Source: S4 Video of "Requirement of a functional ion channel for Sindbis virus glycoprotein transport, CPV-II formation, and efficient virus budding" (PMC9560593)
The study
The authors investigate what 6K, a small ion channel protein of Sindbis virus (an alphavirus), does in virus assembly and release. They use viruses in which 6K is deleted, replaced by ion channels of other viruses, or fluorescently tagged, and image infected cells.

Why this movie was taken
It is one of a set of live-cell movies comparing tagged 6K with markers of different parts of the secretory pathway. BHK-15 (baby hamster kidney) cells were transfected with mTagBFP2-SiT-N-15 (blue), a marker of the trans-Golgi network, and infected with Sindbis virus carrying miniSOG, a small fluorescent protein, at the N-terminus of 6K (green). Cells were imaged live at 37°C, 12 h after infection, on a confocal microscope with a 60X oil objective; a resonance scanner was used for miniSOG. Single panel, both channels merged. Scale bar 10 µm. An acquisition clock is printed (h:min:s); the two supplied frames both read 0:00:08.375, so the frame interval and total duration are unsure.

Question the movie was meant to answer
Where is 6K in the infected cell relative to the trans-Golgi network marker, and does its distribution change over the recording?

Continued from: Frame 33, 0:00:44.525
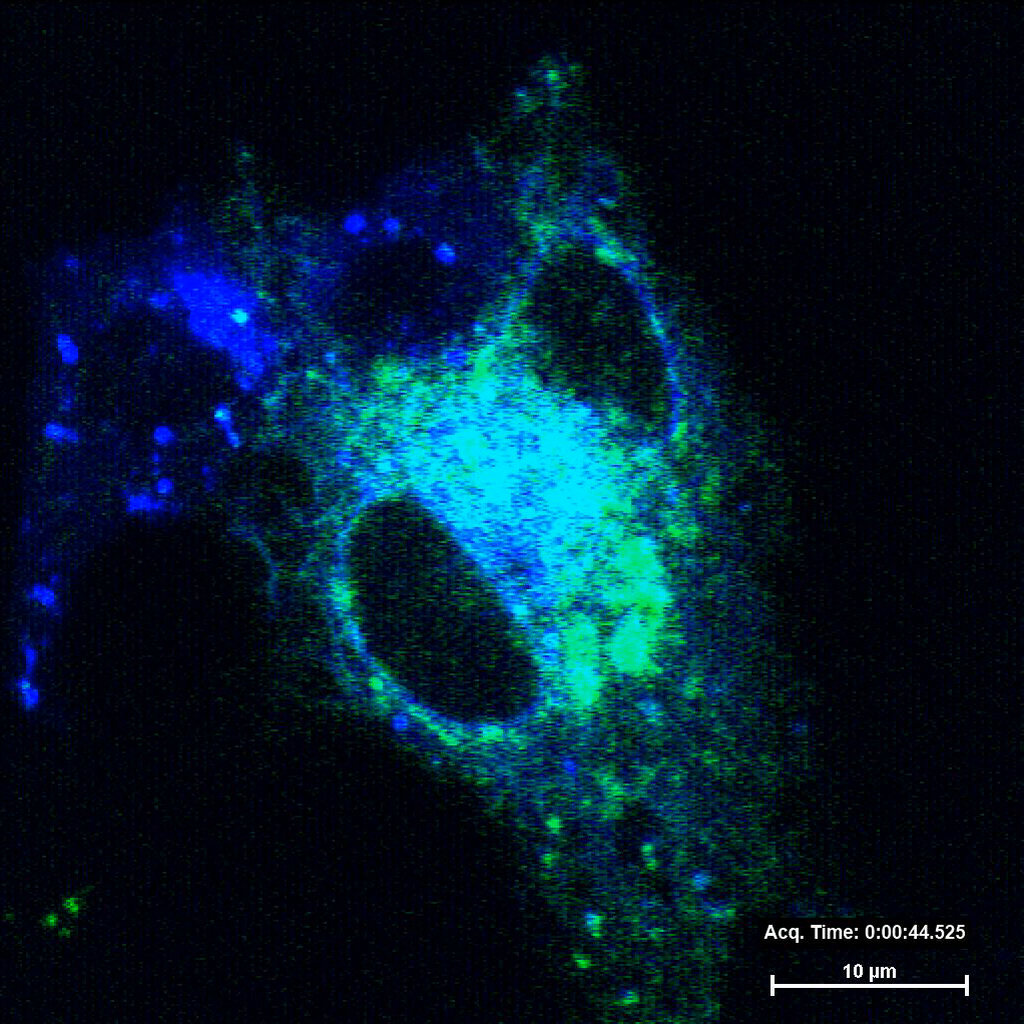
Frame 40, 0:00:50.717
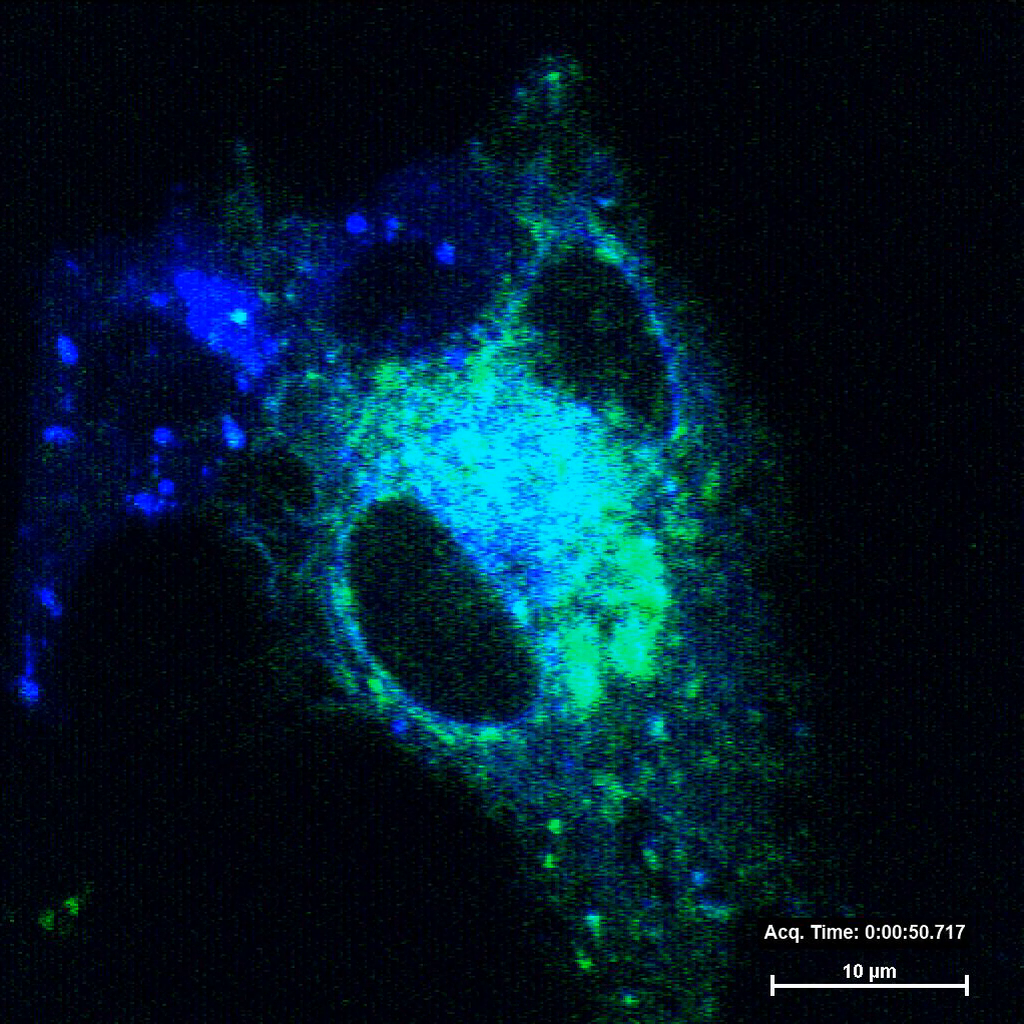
The small organelle carrying 6K and SiT near the neighbour's Golgi follows its own tail. The tail's far end stays put and brightens while the former head fades, in 6K and SiT together, leaving a shorter SiT body with 6K over its outer end, about 1.5 µm further from the Golgi. Motors pulling a tubule whose trailing membrane then catches up could produce this. The matched transfer of both markers makes it less likely that the head merely left focus, although 6K passing into a second vesicle is still possible. The move weakens the earlier idea of a firmly tethered pair.

The head empties mostly between about 45 and 49 s once blending is allowed for, so the transfer probably took a few seconds. On the neighbour's outer edge, the lower SiT body keeps its thin, tubule-like extension.

In the central cell, 6K stays in the SiT-rich mass, lobed bodies and nuclear envelopes. Two peripheral 6K puncta have come to within about 0.5 µm of each other, close enough to be touching, while most others remain within about 0.3 µm. The SiT spot below the lower nucleus has faded, consistent with a carrier moving away or leaving focus.

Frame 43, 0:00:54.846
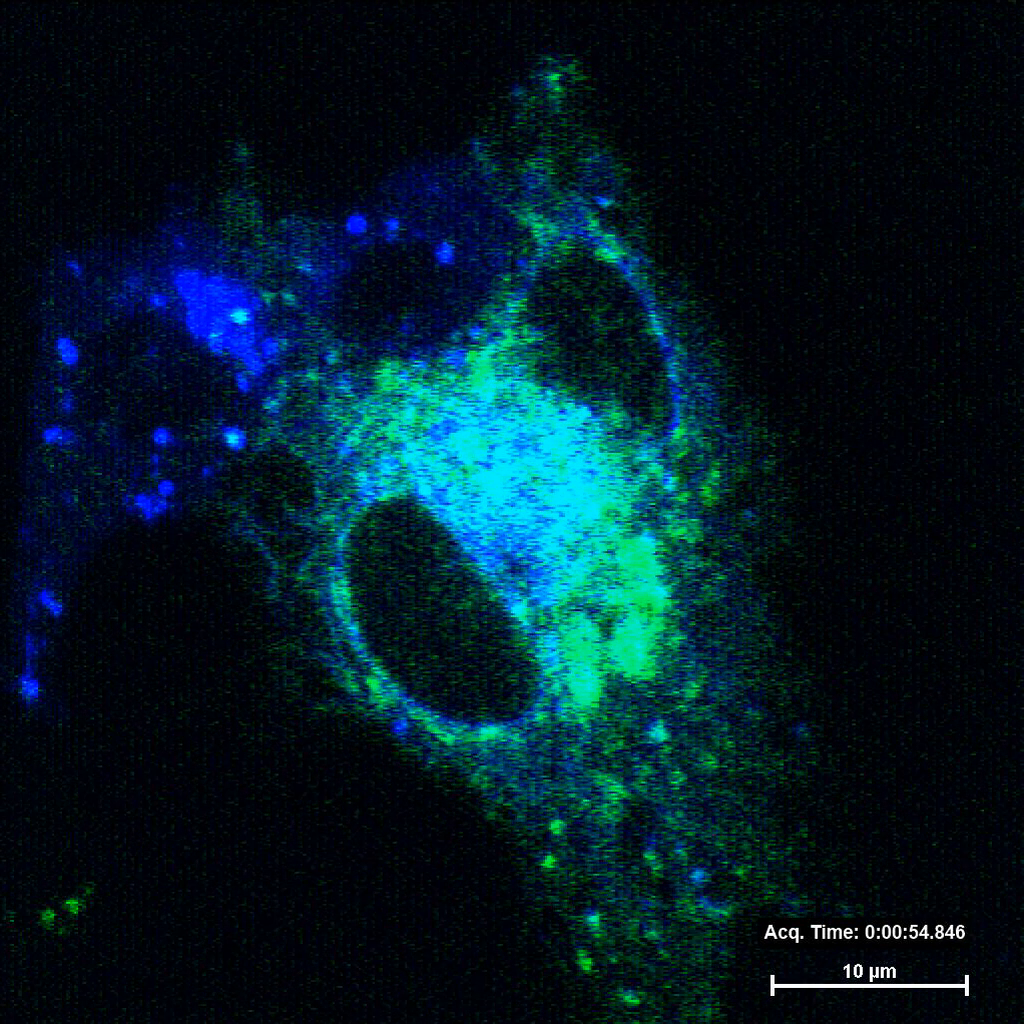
The small organelle carrying 6K and SiT near the neighbour's Golgi has become compact. Its SiT body, elongated toward the Golgi at 50.7 s, rounds up by about 52.8 s and is round at 54.8 s, with 6K now overlapping most of it. This fits the end of the tubule-like move described earlier, with the trailing membrane drawn into one vesicle, and weakens the idea that 6K merely passed beside a second vesicle. Tilting out of focus remains possible. On the outer edge, the lower SiT body's thin extension looks shorter and broader, perhaps retracting.

In the infected cell, the 6K- and SiT-poor gap in the mass beside the lower nucleus is still present and somewhat clearer, at the place where the void was first seen. It is therefore probably a lasting cavity or organelle, with membranes shifting around it. 6K otherwise keeps its distribution, and most traceable peripheral puncta move about 0.3 µm or less. The two puncta that had come together begin to part again, from about 0.5 to 0.7 µm, so they have not visibly fused.

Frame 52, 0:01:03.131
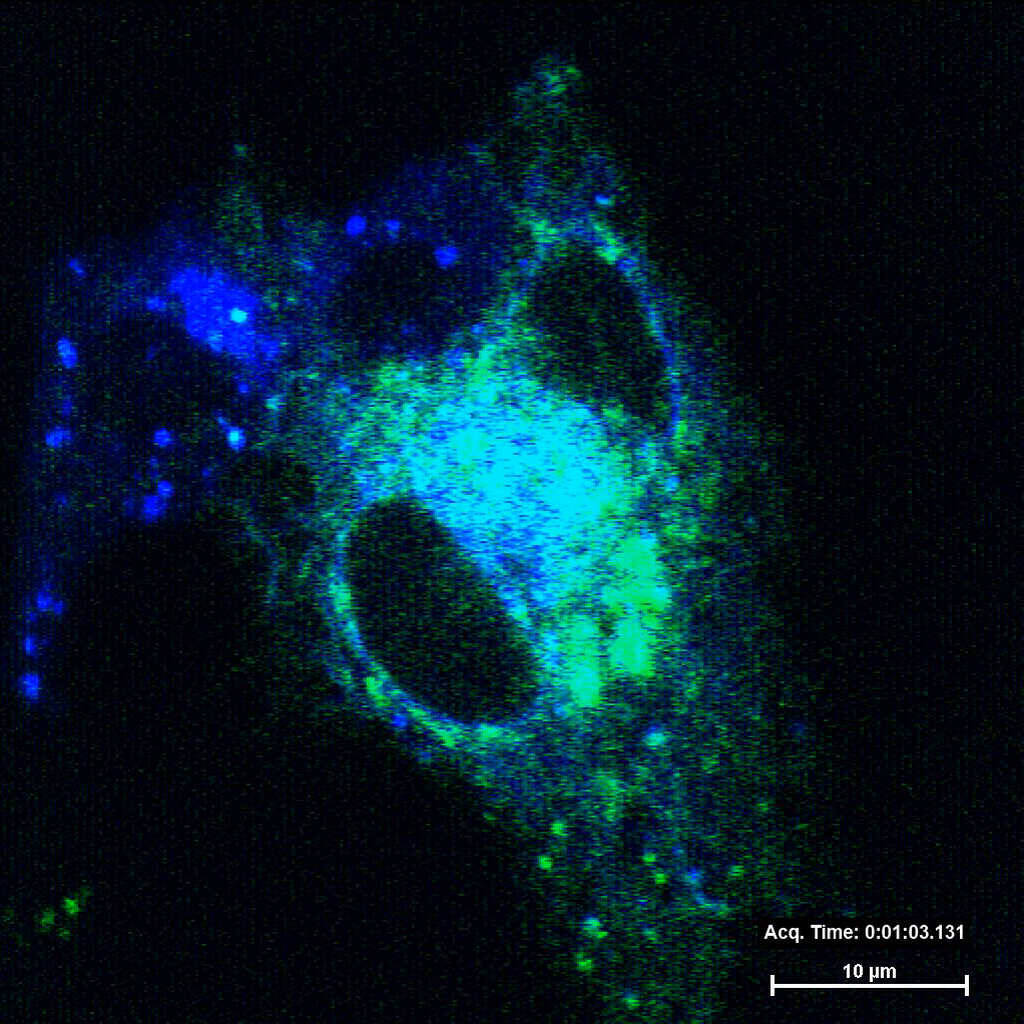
The small organelle carrying 6K and SiT near the neighbour's Golgi has put out a second SiT-positive extension, about 1 µm long and now directed roughly toward the Golgi, while 6K stays in its body. The extension builds up from about 56 s, is clear by 58–60 s and persists to 63.1 s, so the compact shape in the last note was not the end of its remodelling. A membrane repeatedly pulled by motors, or probed by tubules, could do this; a second vesicle or a tilt into focus remains possible.

On the neighbour's outer edge, the lower SiT body's extension has become a separate spot, consistent with fission or a change of focus.

The infected cell still holds 6K in the SiT-rich mass, lobed bodies and nuclear envelopes. In its periphery, a SiT-rich body with some 6K comes into contact with a short, curved strand bearing both markers, perhaps an organelle meeting a tubule. The two 6K puncta that met have parted to about 1.2 µm, and a SiT spot is visible again below the lower nucleus. Most other peripheral 6K puncta stay within about 0.3 µm, so local encounters occur while the main 6K distribution is steady.

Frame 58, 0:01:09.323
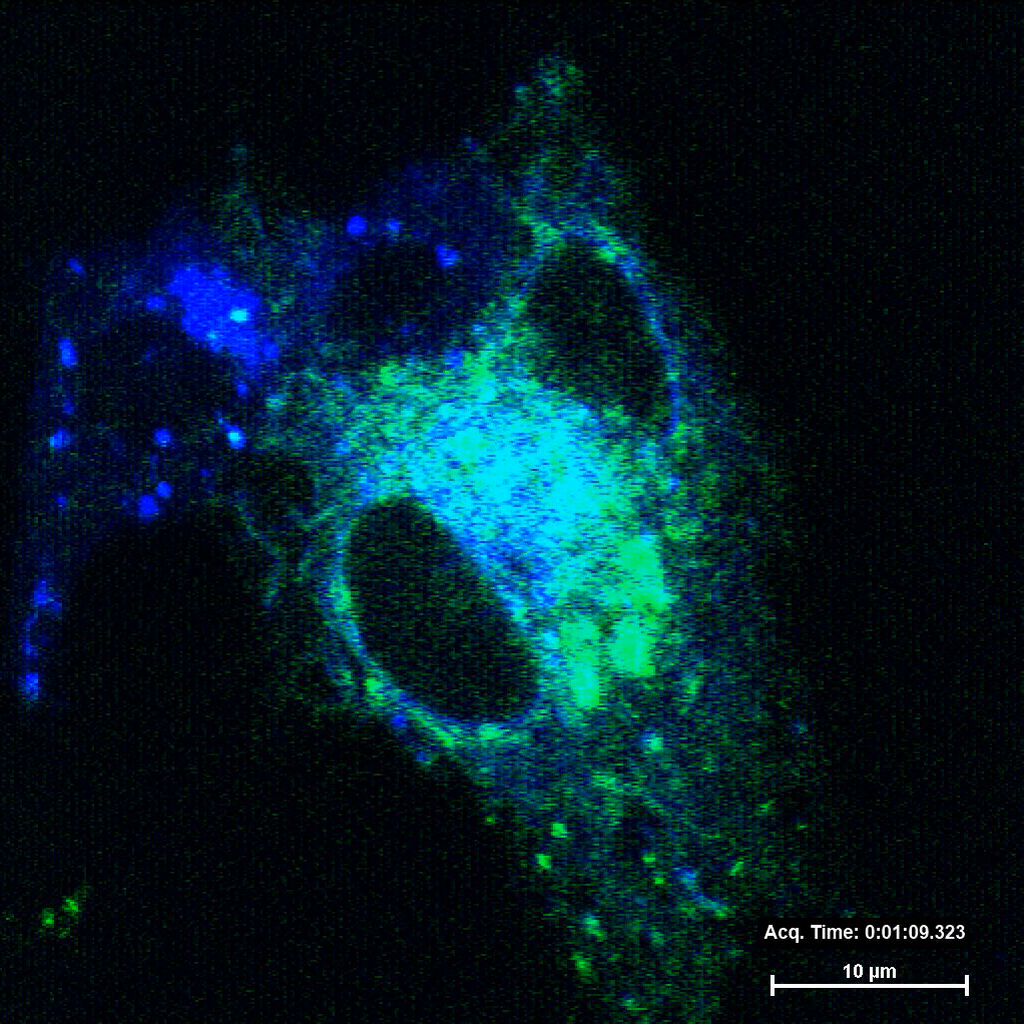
The neighbour's SiT organelles keep exchanging shape along its outer edge. The two lower spots, which looked separate at 63.1 s, are now joined by a thin SiT-positive strand to each other and toward the body above. The last note's suggestion of fission is therefore weaker: a narrow tubule could have persisted below detection or out of focus, though reconnection or vesicles lining up on a shared track would look similar. Further in, two clustered SiT spots have moved slightly apart. The small organelle near the Golgi keeps its SiT extension, with 6K still in its body, so that shape lasts longer than a single moment.

In the infected cell, the SiT spot above the upper nucleus is no longer distinct, probably having moved or left focus. 6K still fills the SiT-rich mass, lobed bodies and nuclear envelopes, and traceable peripheral puncta mostly stay within about 0.3 µm. Individual organelles thus remodel while the overall 6K distribution holds.

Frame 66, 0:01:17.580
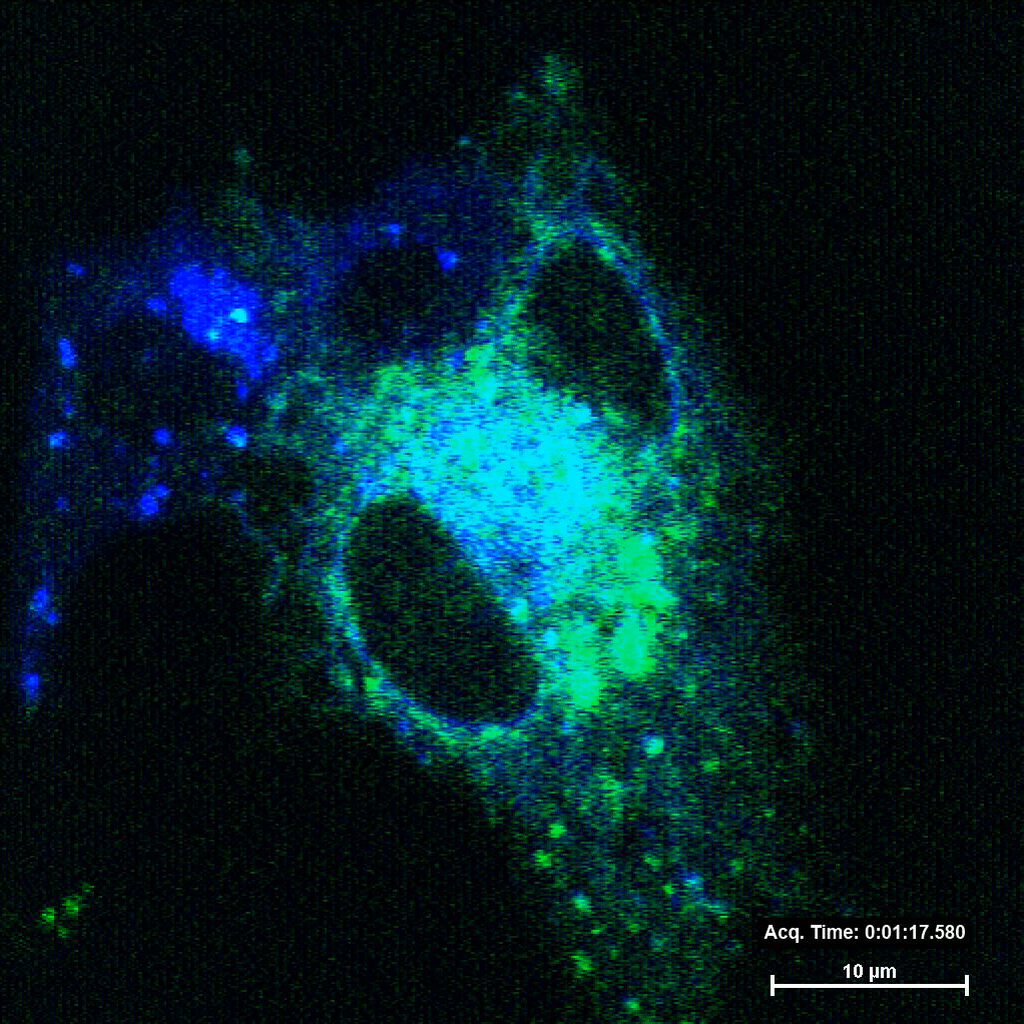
In the infected cell's periphery, a punctum carrying both SiT and 6K pulls away from a neighbouring 6K punctum. Between about 71 and 76 s it draws out as a continuous streak about 1 µm long in the 6K channel, faintly matched by SiT, then gathers into a compact spot about 1.1 µm away, leaving its 6K partner behind. The streak joins start to finish, so this is probably one moving organelle, perhaps a stretched tubule, rather than one spot replacing another. It suggests that 6K and SiT can move together on small carriers. The 6K puncta that met earlier also move apart, to about 1.8 µm, while most others stay nearly fixed. Confinement therefore does not apply to every punctum.

In the neighbours, a bright SiT spot beside the nucleus of the cell above the mass starts to fade visibly after 74.5 s and is largely gone by 77.6 s, probably a carrier that left focus; marker loss is less likely, because nearby spots stay bright. The outer-edge strand has vanished, so a thin tubule slipping in and out of focus is as plausible as fission. The clustered inner spots draw together, and the organelle near the Golgi is rounder, consistent with its extension retracting.

6K still occupies the SiT-rich mass, nuclear envelopes and lobed bodies.

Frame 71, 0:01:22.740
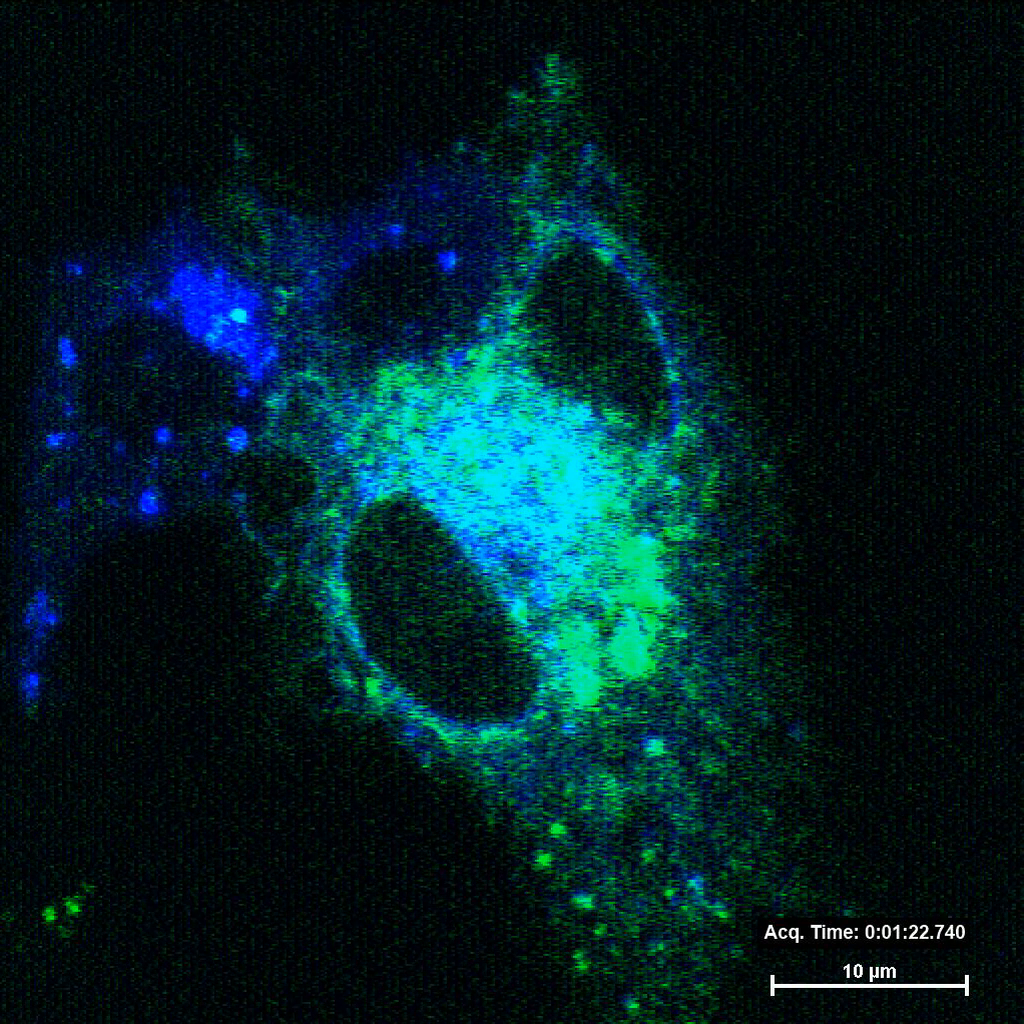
SiT organelles in the left neighbour remodel once more, while the infected cell keeps 6K in the SiT-rich mass, nuclear envelopes and lobed bodies. The two clustered inner spots, already drawn together at 77.6 s, become one compact SiT body by 80.7 s and stay so to 82.7 s. Fusion could do this, but they have parted before, so close apposition or a focal change is equally plausible. On the outer edge, a faint SiT extension again reaches from the two-lobed body toward the lower spot, which supports a thin tubule that is only intermittently detected.

The organelle near the neighbour's Golgi is now round, with less evident 6K over it; 6K may have partly separated from SiT, bleached or left focus. The 6K spot on the Golgi itself stays put.

In the infected cell, the 6K- and SiT-poor gap beside the lower nucleus persists. The carrier bearing SiT and 6K that moved in the last interval stays near where it stopped, so its run was brief. The two 6K puncta that met earlier are now about 2.3 µm apart, nearly their starting distance; most other traceable puncta move about 0.3 µm or less.

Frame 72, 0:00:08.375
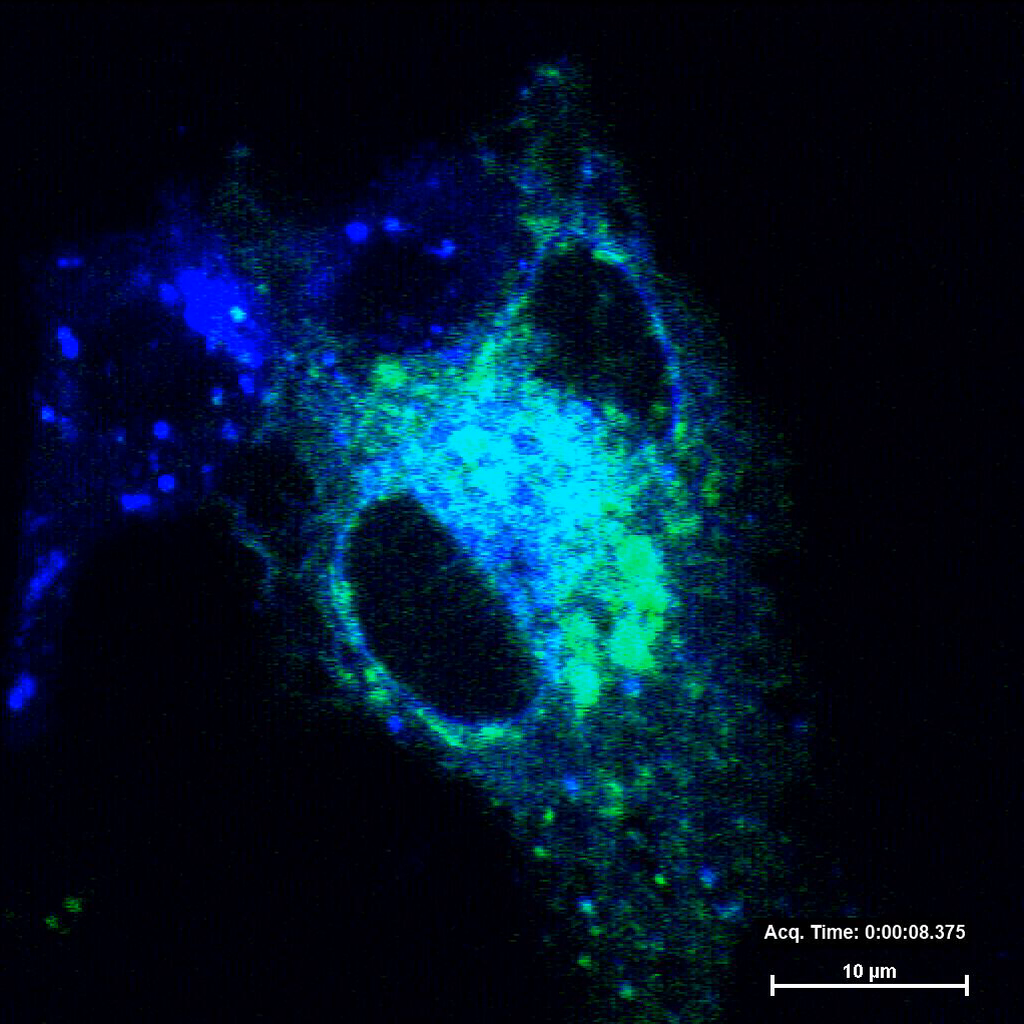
The clock has returned to the start, because playback has looped, so I compare 8.4 s with 82.7 s in clock order. Over these 74 seconds the infected cell keeps its main 6K pool in place, overlapping SiT in the mass between the nuclei, lining the nuclear envelopes and filling the SiT-poorer lobed bodies. Most matched peripheral 6K puncta end within about 0.8 µm, but endpoints hide excursions: two of them met and parted again, and a carrier bearing SiT and 6K made a run of about 1 µm. A steady pool can still have cargo passing through it.

The neighbours' smaller SiT organelles are rearranged. One spot beside the upper neighbour's nucleus is gone, while the 6K spot on the left Golgi remains. A separate SiT spot at 8.4 s lay about 0.6 µm from where the small SiT–6K organelle ends, but it faded by about 15 s, well before the tail emerged, so it only slightly weakens the tubule-led reading. Over the recording the background noise rises while the infected cell stays about equally bright, as expected if bleaching was offset by display scaling, so brightness cannot be compared across time and lost faint spots need not mean trafficking.

